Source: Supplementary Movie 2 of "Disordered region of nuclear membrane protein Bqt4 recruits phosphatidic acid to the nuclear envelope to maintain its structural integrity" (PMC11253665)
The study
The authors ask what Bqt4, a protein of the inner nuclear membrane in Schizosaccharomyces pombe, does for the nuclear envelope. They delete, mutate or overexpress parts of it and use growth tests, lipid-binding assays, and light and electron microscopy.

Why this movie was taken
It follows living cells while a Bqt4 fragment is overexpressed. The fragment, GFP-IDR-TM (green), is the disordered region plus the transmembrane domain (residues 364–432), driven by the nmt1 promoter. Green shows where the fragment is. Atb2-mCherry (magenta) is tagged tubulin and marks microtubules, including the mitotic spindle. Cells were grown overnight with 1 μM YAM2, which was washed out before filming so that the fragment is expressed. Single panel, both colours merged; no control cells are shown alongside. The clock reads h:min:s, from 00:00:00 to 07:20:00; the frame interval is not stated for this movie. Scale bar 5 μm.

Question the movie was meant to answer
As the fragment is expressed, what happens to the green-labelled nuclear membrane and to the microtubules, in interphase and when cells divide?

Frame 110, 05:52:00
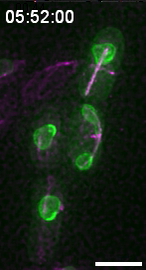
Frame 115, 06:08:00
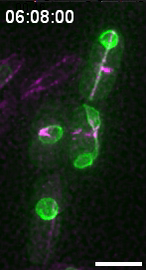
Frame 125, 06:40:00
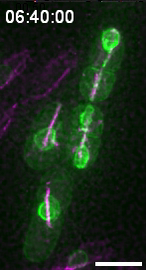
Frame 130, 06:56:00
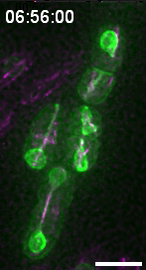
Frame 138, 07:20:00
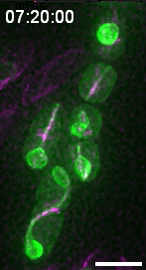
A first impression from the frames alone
Atb2-lined bridges outlast the mid-cell microtubule array, as if spindle disassembly is uncoupled from mitotic exit. Seen: in the first mitosis mid-cell Atb2 appears by 01:28-01:36 and the spindle is being lost by 01:44. In the second round mid-cell Atb2 is present at 05:52 in the topmost cell and its sister, yet Atb2 still lines tube or bridge at 06:40, with a septum appearing. The upper cell of the lower pair keeps an Atb2 line from 06:56 to 07:20. Known: in fission yeast, late spindle disassembly depends on local nuclear envelope opening in the middle of the anaphase bridge. Inference: fragment-loaded membrane may block that opening, leaving the septum to break the connection. Later interphase bundles running along the tube are an alternative.

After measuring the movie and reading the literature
Microtubules linger in nuclear membrane tube past septation
In one of four yeast cells dividing while overloaded with a nuclear-membrane fragment, a microtubule line stayed in an empty nuclear-membrane tube for at least 48 minutes after the mid-cell microtubule array appeared, until the new cell wall cut across it; neither of two earlier, less loaded divisions did this.

The cause cannot be tested here: the movie has no midzone, pole, pore or soluble nuclear marker and no control filmed alongside. What can be tested is whether tubulin stays on the membrane tube, and that holds clearly in one of four loaded divisions.

In fission yeast the spindle grows inside the nucleus and ends in a thin membrane bridge between daughter nuclei, where the envelope opens locally at the midzone and exposes it to the cytoplasm (review). The movie has 56 real images, 8 min apart. In the topmost cell's second division the nuclear membrane mass stays at one end and the spindle pushes an empty tube to the other. From the first mid-cell array (05:52) to 06:40, tubulin sits on that tube at 97-100% of positions, with excess 50-99. A septum appears by 06:24-06:32 and the tube is cut by 06:48. Green bleed-through is too small to explain it.

Neither first-round division does this (0 of 2). The lower cell's line is gone 16 min after its array. The upper cell is a weaker contrast: its outer signal is 52 at 24 min, near the topmost cell's 64, but only 55% lies on the tube. One low-green neighbour, partly out of frame, lost its spindle between 04:08 and 04:24. Wild type at 25 C takes about 16.5 min from anaphase B onset to spindle disassembly.

The other loaded cells do not settle it. The sister is crossed by bundles. The upper cell of the lower pair is followed for 24 min and at 16 min is not clearly apart from the first round. The lowest, strongly green with two nuclei, shows little outer tubulin by 16 min after correction, but raw signal remains. After 06:48 the topmost cell's line flares and re-brightens, as cytoplasmic bundles would. The array itself lasts to about 06:32, so 'outlast' is too strong, and a septum beside a spindle is normal in itself.

A general block on bridge opening is disfavoured: three of three bridges or tubes followed in Movie 1 resolved in 25-35 min. At 24 min, two of two one-ended tubes and none of three two-nucleus bridges keep tubulin on 96% or more of the tube. That suggests geometry matters, but it is a grouping made afterwards on single cells, and load, time and light are confounded.

The source paper already reports one-sided chromosomes, cut cells and membrane extrusion along the spindle for this movie. What is left is one timing observation in one cell. Imaging tubulin with midzone and pore markers in one-ended and two-nucleus divisions would decide it.

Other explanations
1. Fragment-loaded membrane blocks local envelope opening at the bridge midzone (the reader's inference). For: local nuclear pore disassembly at the midzone exposes the spindle to the cytoplasm in S. pombe (review); the one clear case is in the loaded round. Against: 3 of 3 Movie 1 bridges or tubes resolve in 25-35 min; the loaded lowest cell has little outer-tube Atb2 at +16 min; no opening was measured. About 15%.
2. Cytoplasmic bundles, or an array nucleated at the tube tip, running along the tube. For: flaring and re-brightening after 06:48; Y-shaped bundles in the sister and in the upper cell of the lower pair. Against for the topmost cell at 05:52-06:40: no gap, 97-100% on the tube. About 30% for the topmost cell before the septum; about 65% for its later line and for the sister.
3. General slowing from light or sickness. For: hours of imaging, poor growth on overexpression, and load rises with time. Against: 1 neighbour under the same light loses its spindle in about 8-24 min, but about 2 h earlier and partly out of frame. About 20%.
4. Green bleed-through, compression or repeated frames. Rejected for the topmost cell; still limits the lowest cell.
5. Normal overlap of septation with anaphase. Septum ingression begins in early anaphase B in wild type, before spindle breakage, so a septum beside a spindle is not in itself abnormal; the duration is what is unusual.
The probabilities overlap because causes can combine.

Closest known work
NEAREST: PMC11253665 (source, passages read): same movie; reports extrusion along the spindle, one-sided chromosomes and cut. Left as new: only the time course of tubulin loss, clear in one cell.
PMC5993333 (opened, passages): wild-type timing of anaphase B, septation and spindle disassembly; notes that septation timing may avoid breakage of a persistent spindle. Differs: no membrane overload.
PMC8129912 (opened, review): S. pombe nuclear division needs pore disassembly and local NE breakdown at the bridge midzone, citing Dey 2020 and Exposito-Serrano 2020, which the search did not return and which I did not open. Differs: nothing on Bqt4 overload.
PMC12090705 (opened, passages): budding yeast Nem1 depletion (excess NE) does not block anaphase but delays chromosome-arm recoiling; no spindle persistence seen in the passages read.
PMC4728079 (opened, passages): lipin regulation and NE expansion in mitosis; no matching delay seen in the passages read.
PMC13169360 (opened, passages): Alx1 at the S. pombe spindle-pole hole; background.
PMC2953530 and PMC1993828 (not opened; abstract openings only): nuclear fission without a spindle; mechanics of microtubule-deformed nuclei.

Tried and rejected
Whole-tube median Atb2 was set aside because the mid-cell array crosses the tube; by that measure the first-round upper cell keeps 51-78 to +24 min, so the contrast depends on the on-tube test. Outer thirds with bleed correction replaced it. The bleed coefficient (0.2) is approximate and decides whether the lowest cell looks empty (raw 50, corrected 10). Bleed-through was rejected for the topmost cell. Movie 1 was tried as a repeat and has no tubulin. The sister was dropped as evidence because bundles overlap its short bridge. Bleaching would lower, not raise, late red signal. Path ends were placed by hand; where no bridge remains (02:00 upper, 02:08 lower) the path crosses cytoplasm. The last literature search was refused, so absence from print is weakly tested.

